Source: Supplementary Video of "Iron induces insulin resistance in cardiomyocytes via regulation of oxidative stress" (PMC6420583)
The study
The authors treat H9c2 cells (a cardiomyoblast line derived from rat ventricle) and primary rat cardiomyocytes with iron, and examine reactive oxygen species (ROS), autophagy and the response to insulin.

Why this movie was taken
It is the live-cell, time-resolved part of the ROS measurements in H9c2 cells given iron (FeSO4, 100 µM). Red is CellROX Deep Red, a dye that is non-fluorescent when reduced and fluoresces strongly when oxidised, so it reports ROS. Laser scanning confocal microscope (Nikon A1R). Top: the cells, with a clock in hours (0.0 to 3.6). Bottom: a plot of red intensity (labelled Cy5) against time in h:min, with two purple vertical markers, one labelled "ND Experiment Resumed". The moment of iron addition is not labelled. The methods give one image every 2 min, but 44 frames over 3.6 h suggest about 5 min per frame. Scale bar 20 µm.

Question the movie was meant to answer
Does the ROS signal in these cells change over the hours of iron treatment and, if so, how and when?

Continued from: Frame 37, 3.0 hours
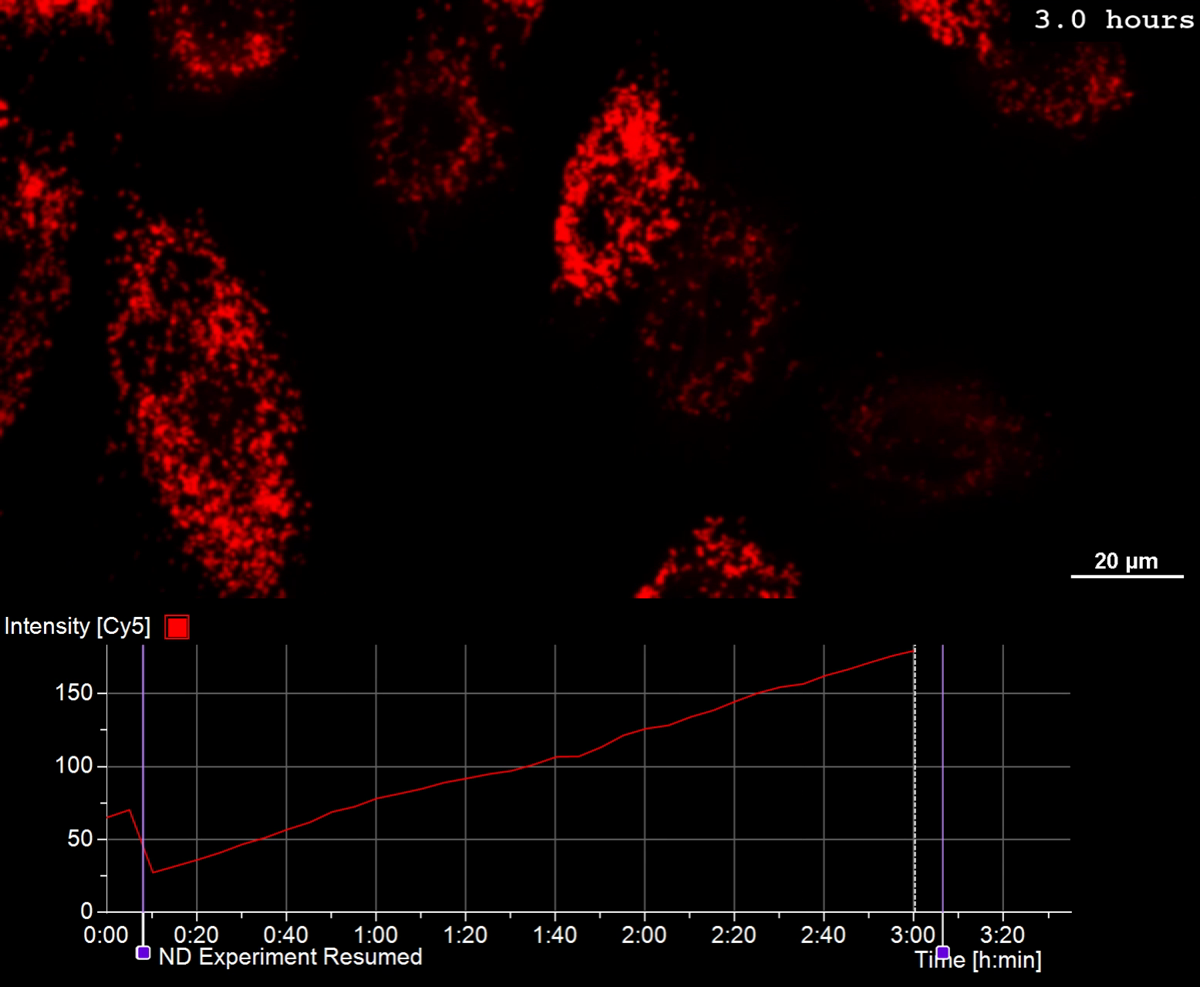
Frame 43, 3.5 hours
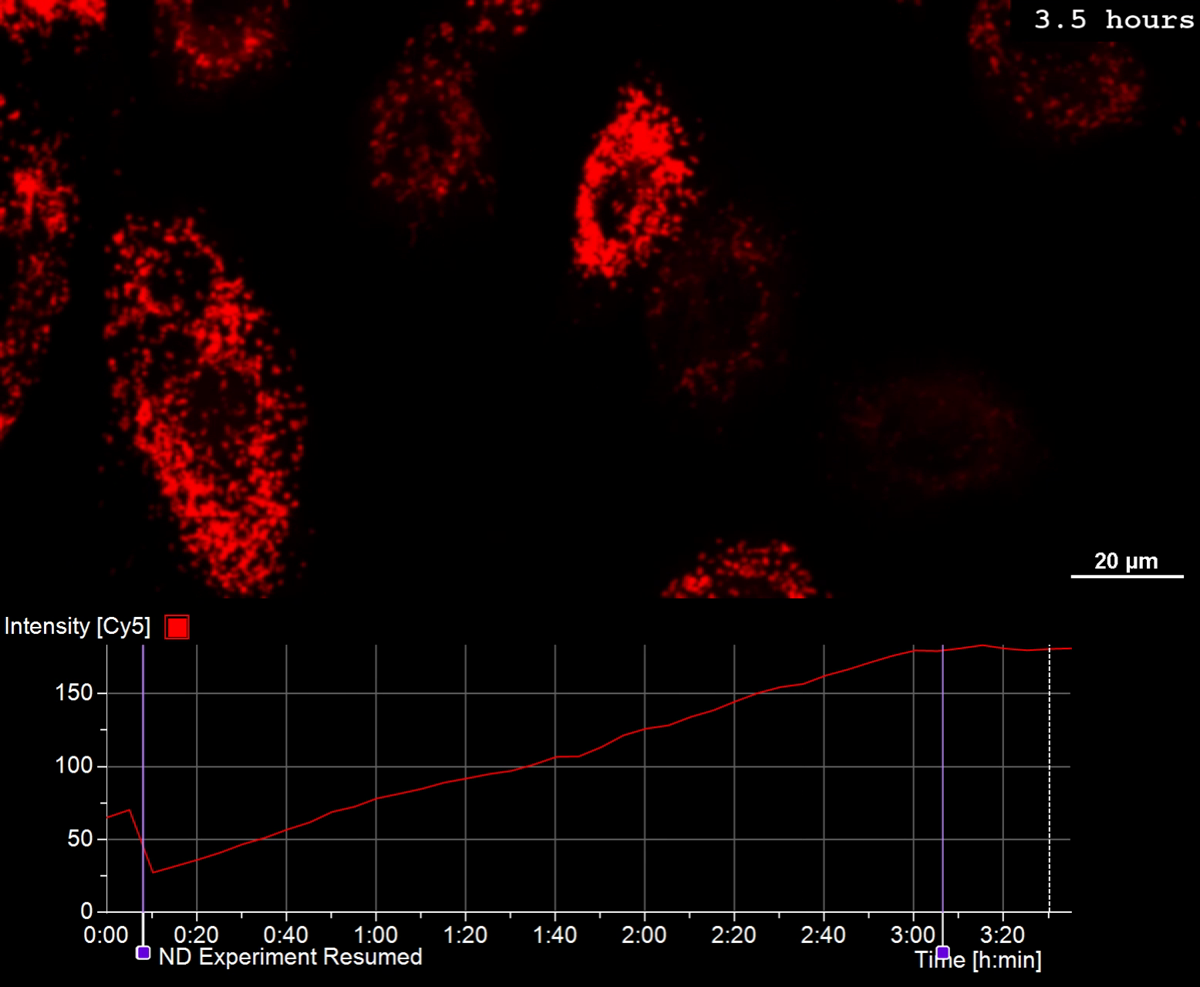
The cell population has stopped gaining net CellROX signal: after nearly three hours of climbing, the mean levels off near 180 at about 3:00 and stays within a few units. The flattening begins just before the second marker (about 3:07), so whatever that marks probably did not start it.

The plateau is a balance between cells, because the plot follows the whole field. The large spread cell is still gaining, by about 13%, and the cells at the left edge and upper left corner also brighten. Against this, the bright cell at the upper right edge largely leaves view, the central cell's neighbour and the lower right cell fade, and the upper left cell dims slightly. The central cell no longer gains: its organelles pack into an area about a fifth smaller, which makes it look brighter, but its total signal slips by a few percent. Its brightest spots are clipped by the display, so that loss may be overstated.

In the upper left cell a haze now fills the region where its nucleus was dark, and the lower right cell's dots lose half their contrast. Dye may be spreading from damaged organelles into the cytosol and nucleus, or out-of-focus organelles may lie over the nucleus as cells round up.

Recovering peroxide defences, spent reduced dye or dye leakage could limit the signal in individual cells. The plateau therefore does not show that ROS production has ended.

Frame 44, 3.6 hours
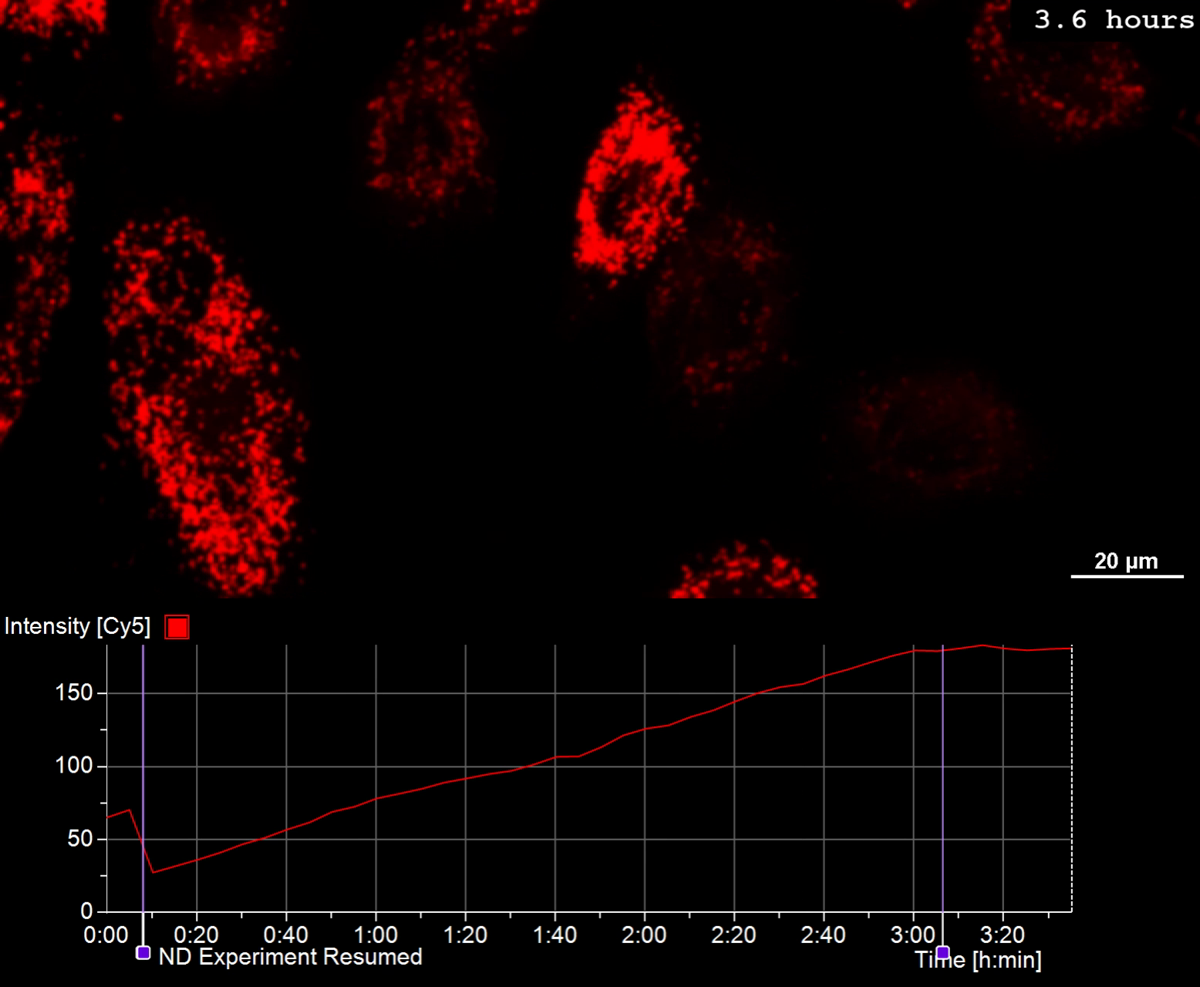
The cells hold their plateau: over these last five minutes the mean CellROX signal stays near 181, about where it has been since 3:00, and no cell clearly gains or loses oxidised dye. The dots inside the large spread cell and the upper middle cell still rearrange slightly, so their organelles remain mobile, although small movements through the optical section would look similar. The central and large spread cells keep dark nuclei, but diffuse signal still covers the nuclear region of the upper left cell and, faintly, that of the lower right cell. No cell bursts or detaches, so this frame gives no sign of outright death. About a tenth of the central cell's labelled area is saturated in the display, which could hide further oxidation there.

Over the movie, the mean rose almost steadily from 10 min to 3 h, then levelled off. The rise is nearly sevenfold from the post-pause low but only about 2.6-fold from the pre-pause peak, a fairer reference if the drop was technical. More than half of it came from two cells, the large spread cell and the central cell. That fits sustained iron-driven oxidation, and in other H9c2 cells the same iron dose raised CellROX above untreated cells within an hour (PMC9818517), but without its own controls this movie alone cannot assign the rise to iron.

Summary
H9c2 cells constantly make superoxide and peroxide and clear them with antioxidant enzymes. Iron that escapes ferritin storage can turn peroxide into hydroxyl radicals. CellROX probably integrates this oxidation, since its oxidised form tends to persist.

At 0.0 h the cells were well spread and held faint signal in threads and dots, probably mitochondria with some lysosomes. Mean intensity fell from about 70 to 27 between 5 and 10 min, across the "Resumed" marker, probably for technical reasons. It then rose almost steadily to 77 at 1.0 h, 125 at 2.0 h and 179 at 3.0 h, before levelling near 181 until 3.6 h.

Between 0.5 and 1.0 h threads gave way to dots, and the cells were already emptying their outer regions. From about 1.5 h they diverged: the central and large spread cells became strongly oxidised, while the lower right cell and later the central cell's neighbour faded. Late on, haze spread over the nuclear regions of the lower right and upper left cells; no cell in view visibly burst.

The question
Yes, the CellROX signal changes, but the movie answers the question only partly. The trace shows a sustained rise from 10 min to 3.0 h, then a plateau to 3.6 h. The gain is about 2.6-fold over the pre-pause peak, or nearly sevenfold over the post-pause low. The plot follows the whole field, and the cells do not share the rise: the large spread and central cells supply more than half of it. The plateau is a balance, with the large spread cell still gaining while others fade or leave view, so it need not mean ROS production stopped.

In other H9c2 cells, 100 µM FeSO4 raised CellROX above untreated cells by 55 min, and an antioxidant reduced the rise (PMC9818517). This movie agrees with that, but without untreated cells or a marked iron addition it cannot attribute its own rise to iron, or exclude dye loading, light-induced oxidation or focus. In-plane compaction explains little of the two bright cells' gain between 2.0 and 3.0 h.

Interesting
1. Starting brightness does not predict outcome. The large spread cell began dim for its area and became one of the brightest, still gaining at 3.5 h, while the lower right cell began brighter, stopped gaining after 1 h and faded. Cells may differ in iron handling. The divergence is clear, its cause uncertain. Test: track single cells in z-stacks with a labile-iron probe.

2. In the lower right cell the dots lose about three quarters of their contrast between 1.5 and 3.5 h, while total signal falls only about a quarter. Dye seems to move from organelles into a haze, as if mitochondria were depolarising, though defocus is not excluded. Test: z-stacks with a membrane-potential dye, and mitochondrial and lysosomal markers to identify the dots.

3. Retraction starts early. The labelled base of the large spread cell narrows from about 49 µm at 0.0 h to 30 µm at 1.0 h and 16 µm at 3.6 h, so much of it precedes the strongest oxidation. This could be a response to iron, handling or light, cytoskeletal retraction, or organelle transport. Sure of the narrowing, unsure of the cause. Test: membrane and actin labels, with iron chelator, antioxidant and untreated controls.

